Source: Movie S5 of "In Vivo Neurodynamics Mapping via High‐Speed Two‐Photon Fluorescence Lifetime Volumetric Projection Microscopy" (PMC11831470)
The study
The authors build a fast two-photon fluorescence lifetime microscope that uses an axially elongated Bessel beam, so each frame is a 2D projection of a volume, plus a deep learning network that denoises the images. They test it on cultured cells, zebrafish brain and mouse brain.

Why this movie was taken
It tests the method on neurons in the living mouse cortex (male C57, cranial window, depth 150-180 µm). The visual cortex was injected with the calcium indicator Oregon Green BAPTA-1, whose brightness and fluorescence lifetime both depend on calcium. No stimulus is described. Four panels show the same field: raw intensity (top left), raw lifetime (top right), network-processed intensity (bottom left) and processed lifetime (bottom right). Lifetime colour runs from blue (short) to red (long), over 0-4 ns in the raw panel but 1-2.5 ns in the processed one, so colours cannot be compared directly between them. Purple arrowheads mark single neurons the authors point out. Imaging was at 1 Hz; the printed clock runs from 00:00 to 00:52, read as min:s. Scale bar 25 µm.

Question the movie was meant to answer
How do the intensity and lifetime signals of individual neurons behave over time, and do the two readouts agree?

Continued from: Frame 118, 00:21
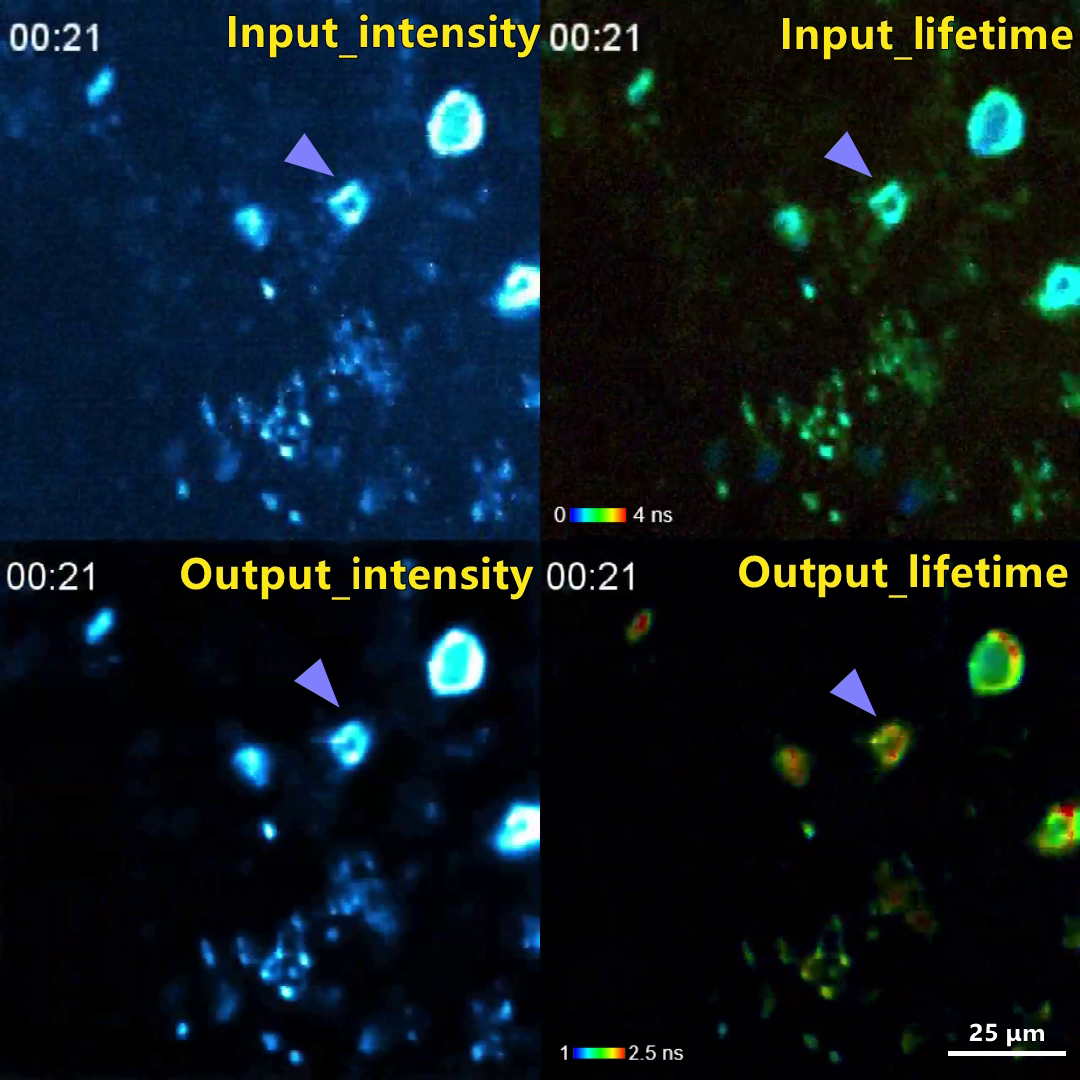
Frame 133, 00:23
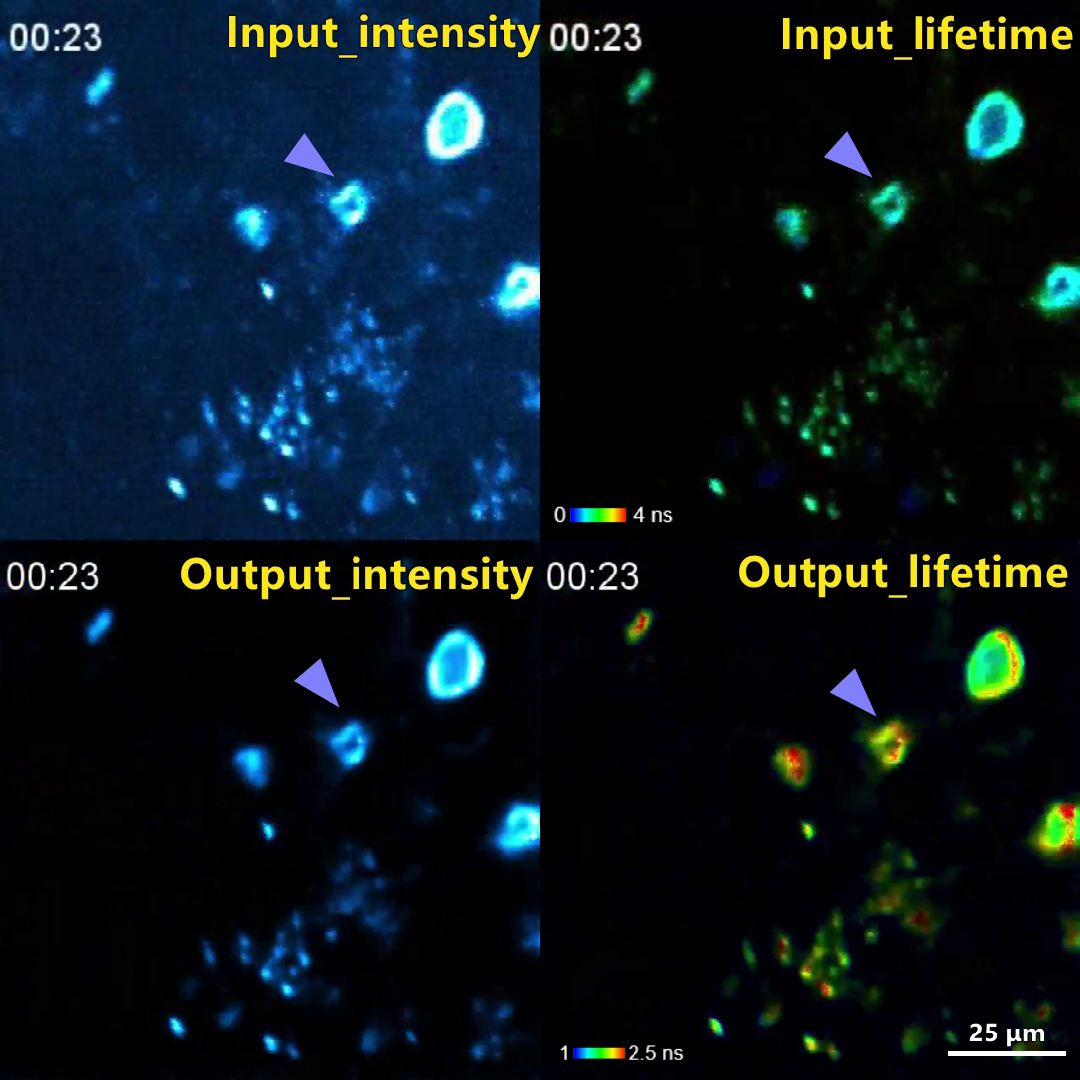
The large soma beyond the arrowed neuron keeps its two-part layout, a brighter rim around a dimmer, shorter-lifetime centre that is probably the nucleus. Its outline lengthens by about 1 µm and its raw rim brightens slightly while the centre does not, and its lifetimes hold steady, which continued drift explains better than calcium clearance. Lower in the field, one compact spot brightens and slides nearly 2 µm by 00:23 as the beaded processes resolve into more separate points.

The arrowed neuron keeps its ring with raw brightness unchanged, and its processed lifetime at 00:23 is no longer than at 00:21, so it shows no transient. The neighbour's processed lifetime lengthens by about 0.1 ns at 00:23, but its raw lifetime does not and its lower end reads short. That is not a convincing calcium rise, especially as both lifetime maps shift field-wide at 00:23. The thin line beside the arrowed soma has vanished by 00:22, so it was more likely a motion jump than a neurite.

The faint rounded patches among the beads still read about 1 ns or less in raw lifetime. They may be weakly loaded, low-calcium cells, though such dim signals are unreliable.

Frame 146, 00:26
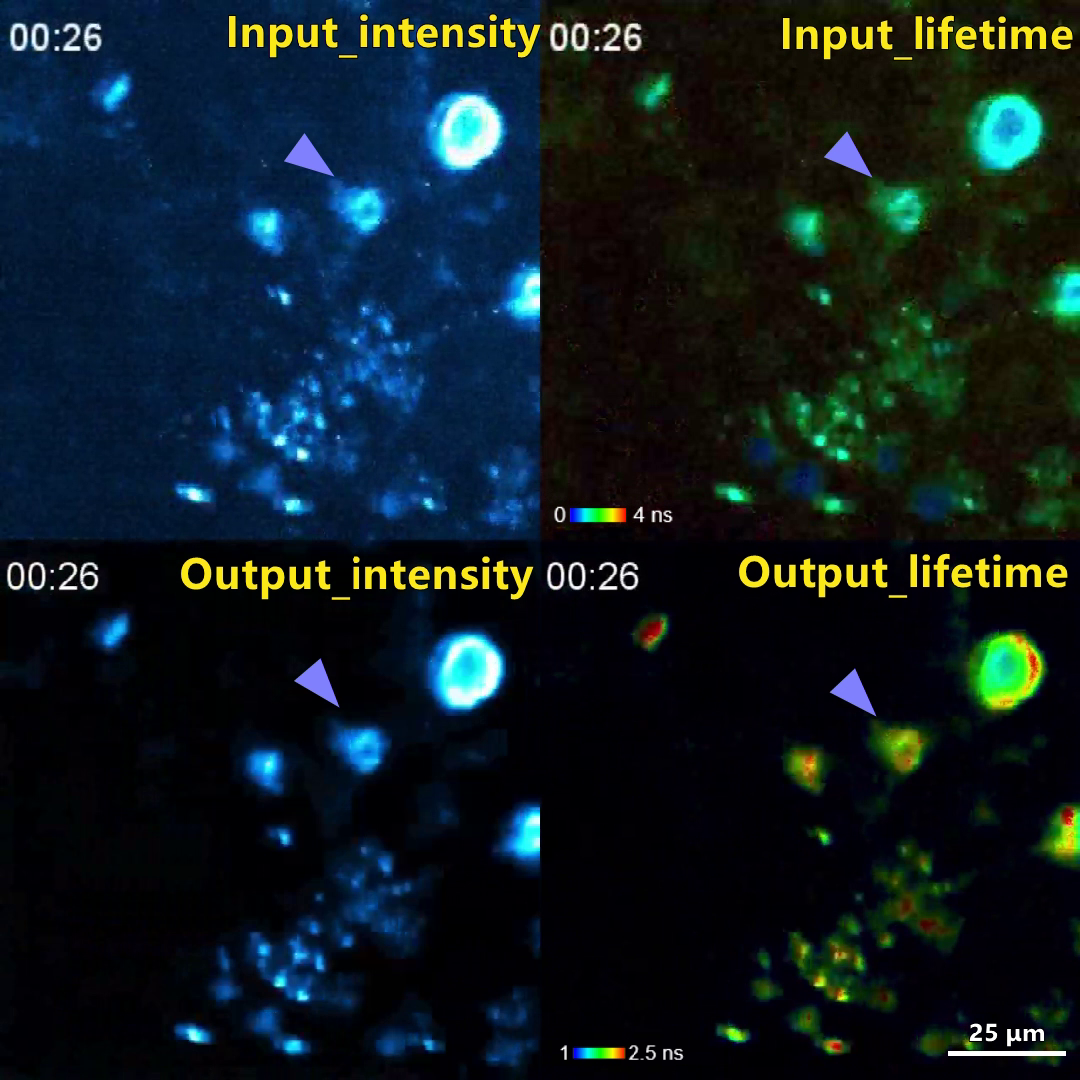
The cortex jolts sideways within about a second: between 00:25 and 00:26 cells across the field move roughly 3 µm the same way. Compact spots low in the field stretch along that direction, consistent with motion during scanning. As the arrowed neuron moves, its raw rim dims and its centre partly fills in, as expected if a shift in depth brings cytoplasm over the probable nucleus or motion blurs the ring.

The arrowed neuron comes nearer to a transient in the processed panels: its lifetime climbs by about 0.15 ns by 00:25 with rising brightness, while the neighbour's lifetime does not climb, then both fall by 00:26. But other cells brighten with it, raw intensity shows no matching rise, and the fall coincides with the jolt. Its raw lifetime hardly changes before the jolt and reads longer at 00:26, opposite to the processed map; the dimmer rim mixing with longer-lifetime background could cause that. A small calcium rise is possible but unproven. The small cell far from the others instead reads longer through 00:26 without brightening.

Four rounded patches among the beads, about 5-7 µm wide or smaller, read near 1 ns or less in raw lifetime as the tissue shifts, so they are probably real structures: weakly loaded low-calcium cells or autofluorescence. The processed map gives them longer lifetimes, so its values there are doubtful.

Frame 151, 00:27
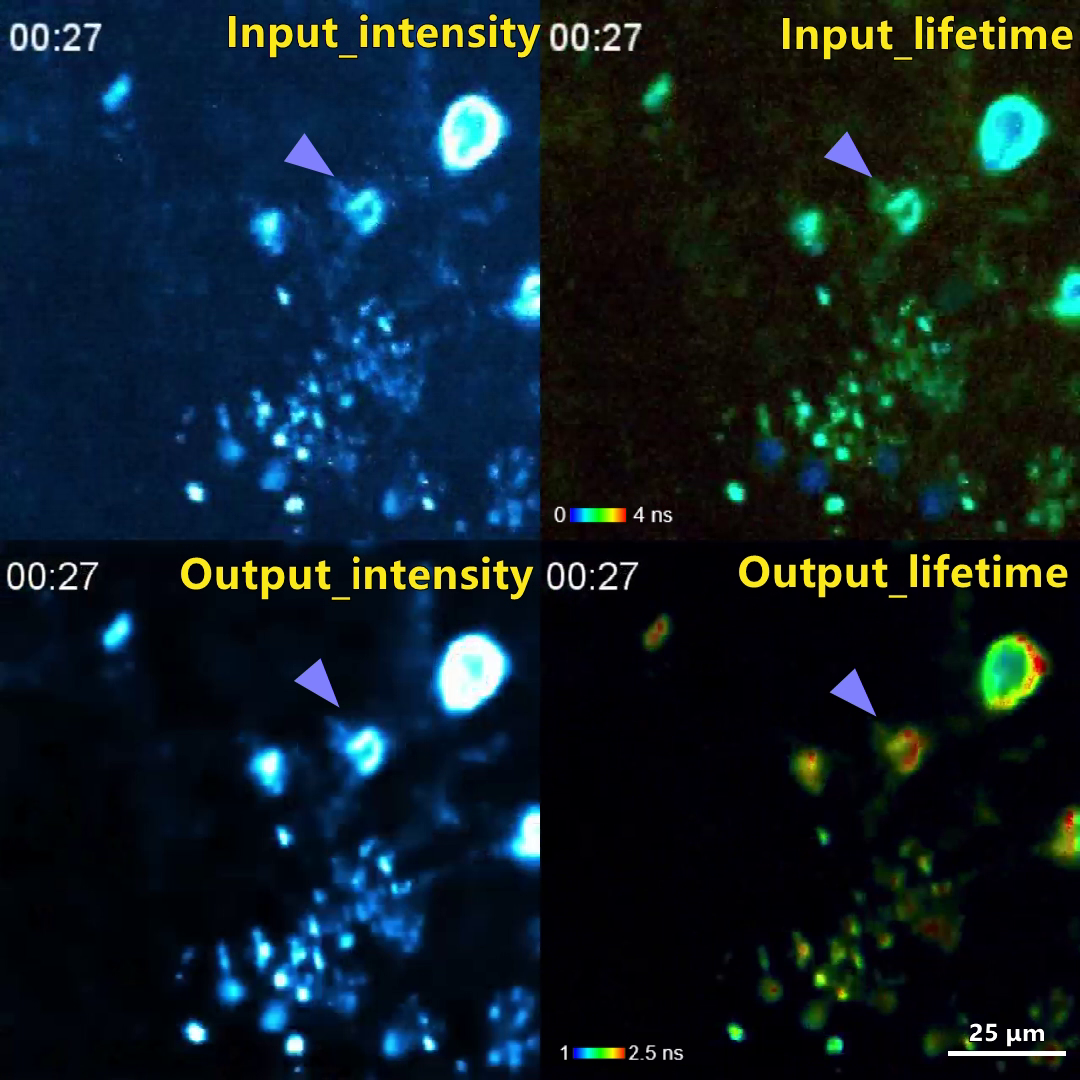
The cortex steadies after the jolt, and the arrowed neuron's ring reappears within one sample, though dimmer and less closed than before. The stretched spots low in the field round up again, so motion blur explains part of the filling at 00:26, but the incomplete recovery suggests that a small lasting change of depth came with it. Most somata move only about another half micrometre. A faint extension on the arrowhead side of the soma and a strand below it become easier to see, probably proximal dendrites, which fits a new level of the cell.

The arrowed rim brightens in raw intensity and lengthens on one side in processed lifetime, so the two readouts agree better here. A calcium rise is possible, but sharper sampling would also brighten the rim, and raw lifetime shows no clear matching rise. The small distant cell's processed lifetime shortens, while the field-wide processed brightening far exceeds the raw change, arguing against shared activity. The four short-lifetime patches move with the tissue and stay distinct in the raw map, strengthening the case that they are real structures.

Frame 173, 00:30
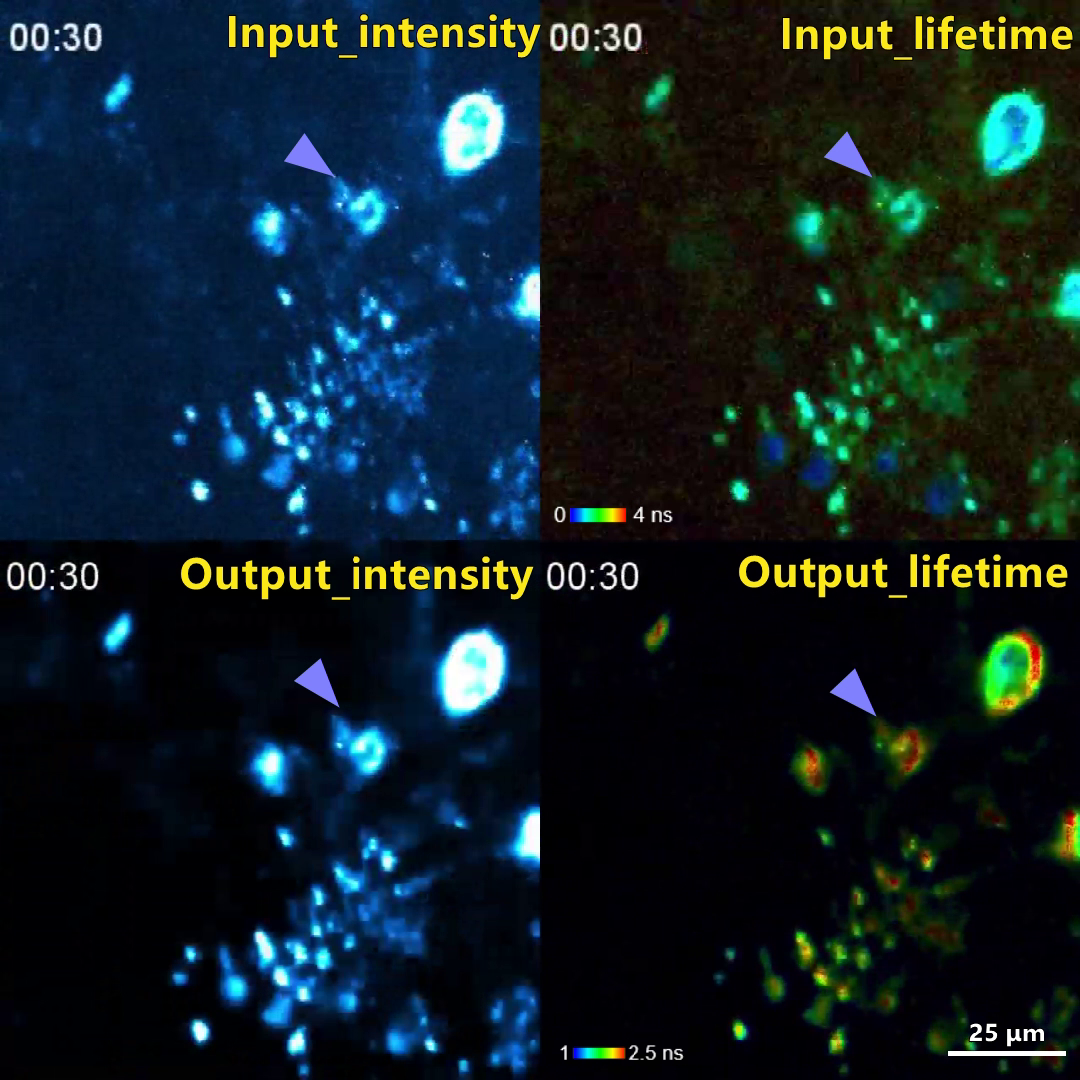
The arrowed neuron still gives no convincing calcium transient, while slow drift reveals more of its surroundings. Its ring around the probable nucleus persists, and the extension on its arrowhead side becomes a more distinct, spotted lobe by 00:30, perhaps a proximal dendrite or another process lying against it. A thin strand between the upper somata and the beads appears at 00:28 and has faded by 00:30, as a neurite crossing the imaged volume might. The beads and short-lifetime patches slide about 1 µm, and the large soma's outline lengthens slightly around a still dim centre.

At 00:28 the arrowed cell, its neighbour and many beads read longer together in processed lifetime, but raw intensity does not rise and processed intensity falls, so shared calcium entry is unsupported. The four patches stay coherently short at 00:29, when the raw background breaks into noise. That again favours real structures, either low-calcium dye or autofluorescence, which this movie cannot separate.

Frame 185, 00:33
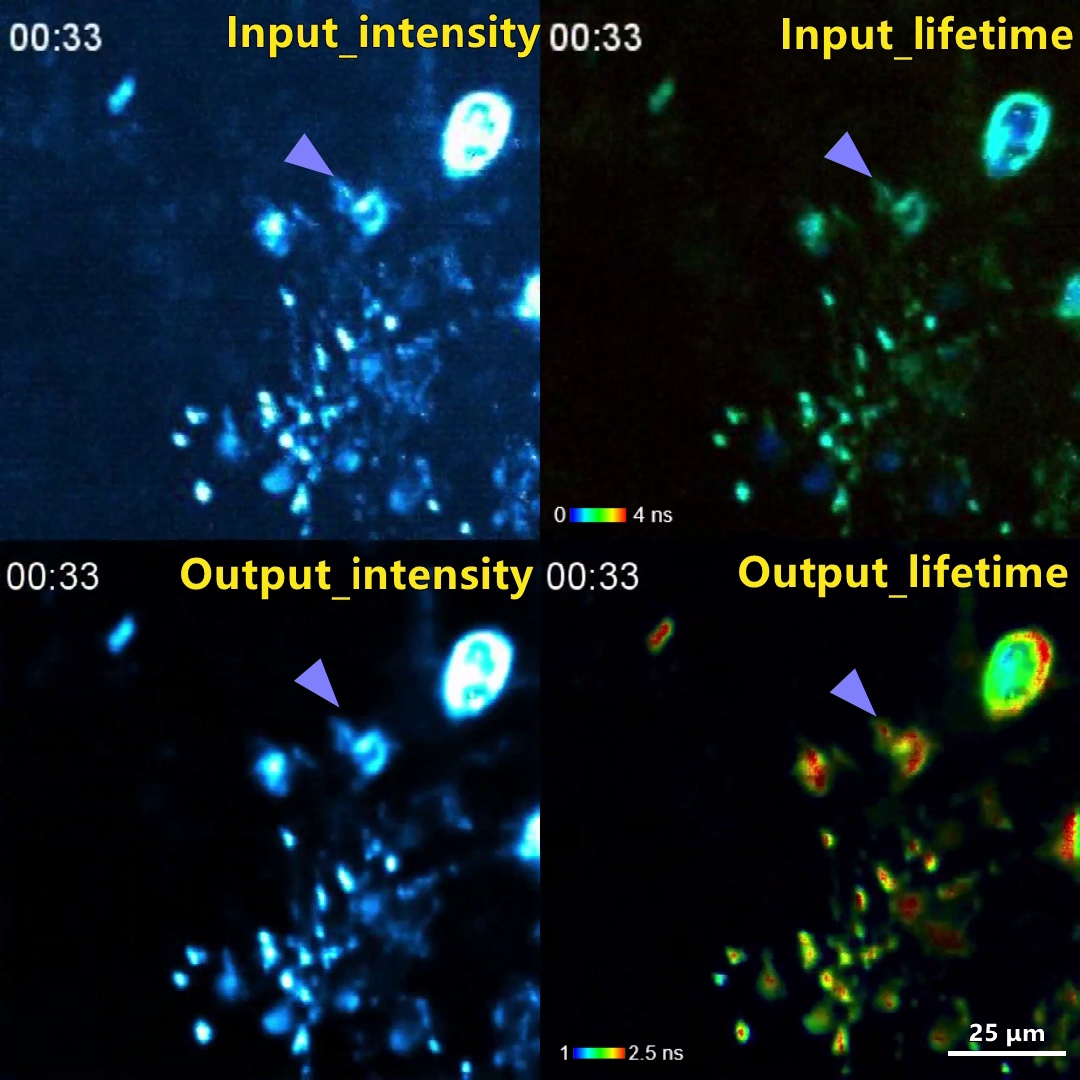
Slow drift brings more neurites into the imaged volume, while the arrowed neuron shows no convincing calcium transient. By 00:32-00:33, fine beaded strands run from below the upper somata toward the bead cluster, and several beads lengthen along the same direction. Some beads are therefore probably varicosities or cross-sections of dye-filled neurites. The neighbour's side process also becomes clearer, and the somata slide by about half a micrometre together.

The arrowed soma's ring holds its brightness but stays open on one side, while the lobe on its arrowhead side looks more continuous with it, favouring a proximal dendrite over a separate process. In the large soma, brighter material now crosses the dim centre, perhaps cytoplasm above or below the probable nucleus, while a compact core reads shorter in raw lifetime.

The readouts again disagree: the arrowed cell's processed lifetime rises by about 0.1 ns at 00:31, together with its neighbour's, and is back by 00:33, with no change in raw rim brightness and almost none in raw lifetime. The field-wide processed dimming at 00:31 has no raw counterpart, so shared calcium clearance is unsupported.

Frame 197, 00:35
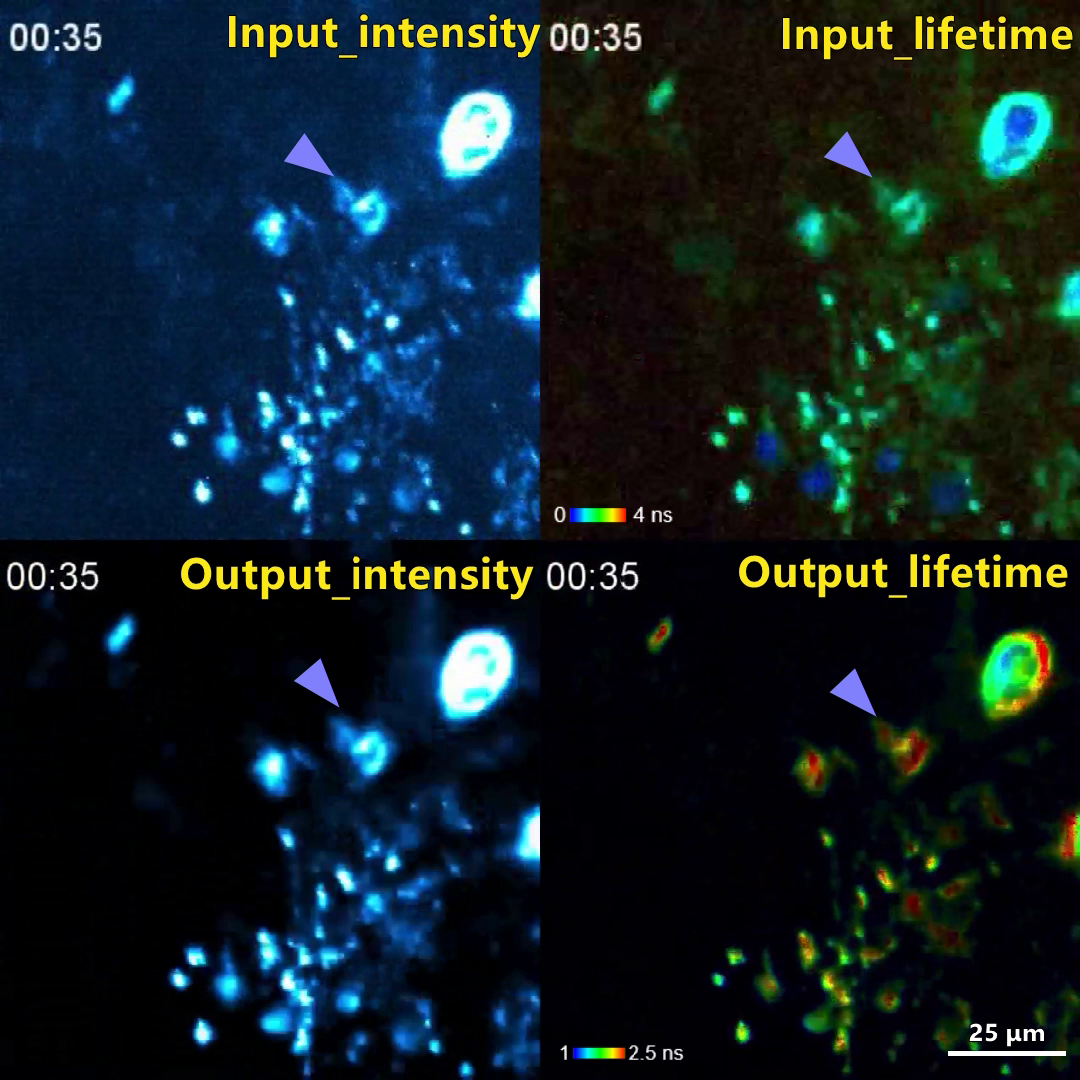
The cortex is now steadier, and the arrowed neuron gives no clear calcium transient. By 00:35 its rim reads about 0.1 ns longer in processed lifetime than at 00:34, but its neighbour and the edge cell lengthen too, so the change is not specific to this cell even though several beads read shorter. Its raw rim brightness and raw lifetime stay flat, so calcium entry is unsupported. The processed dimming at 00:34 and rebound at 00:35 again lack a raw counterpart.

In the large soma, the dim centre reads shorter than the rim in both lifetime maps, and more compactly so by 00:35, which supports a distinct compartment, probably the nucleus. When the raw background rises into noise at 00:34, the four short-lifetime patches stand out, and an isolated faint patch beyond the neighbour becomes visible. It persists weakly at 00:35, so it is probably a weakly loaded cell rather than one switching on.

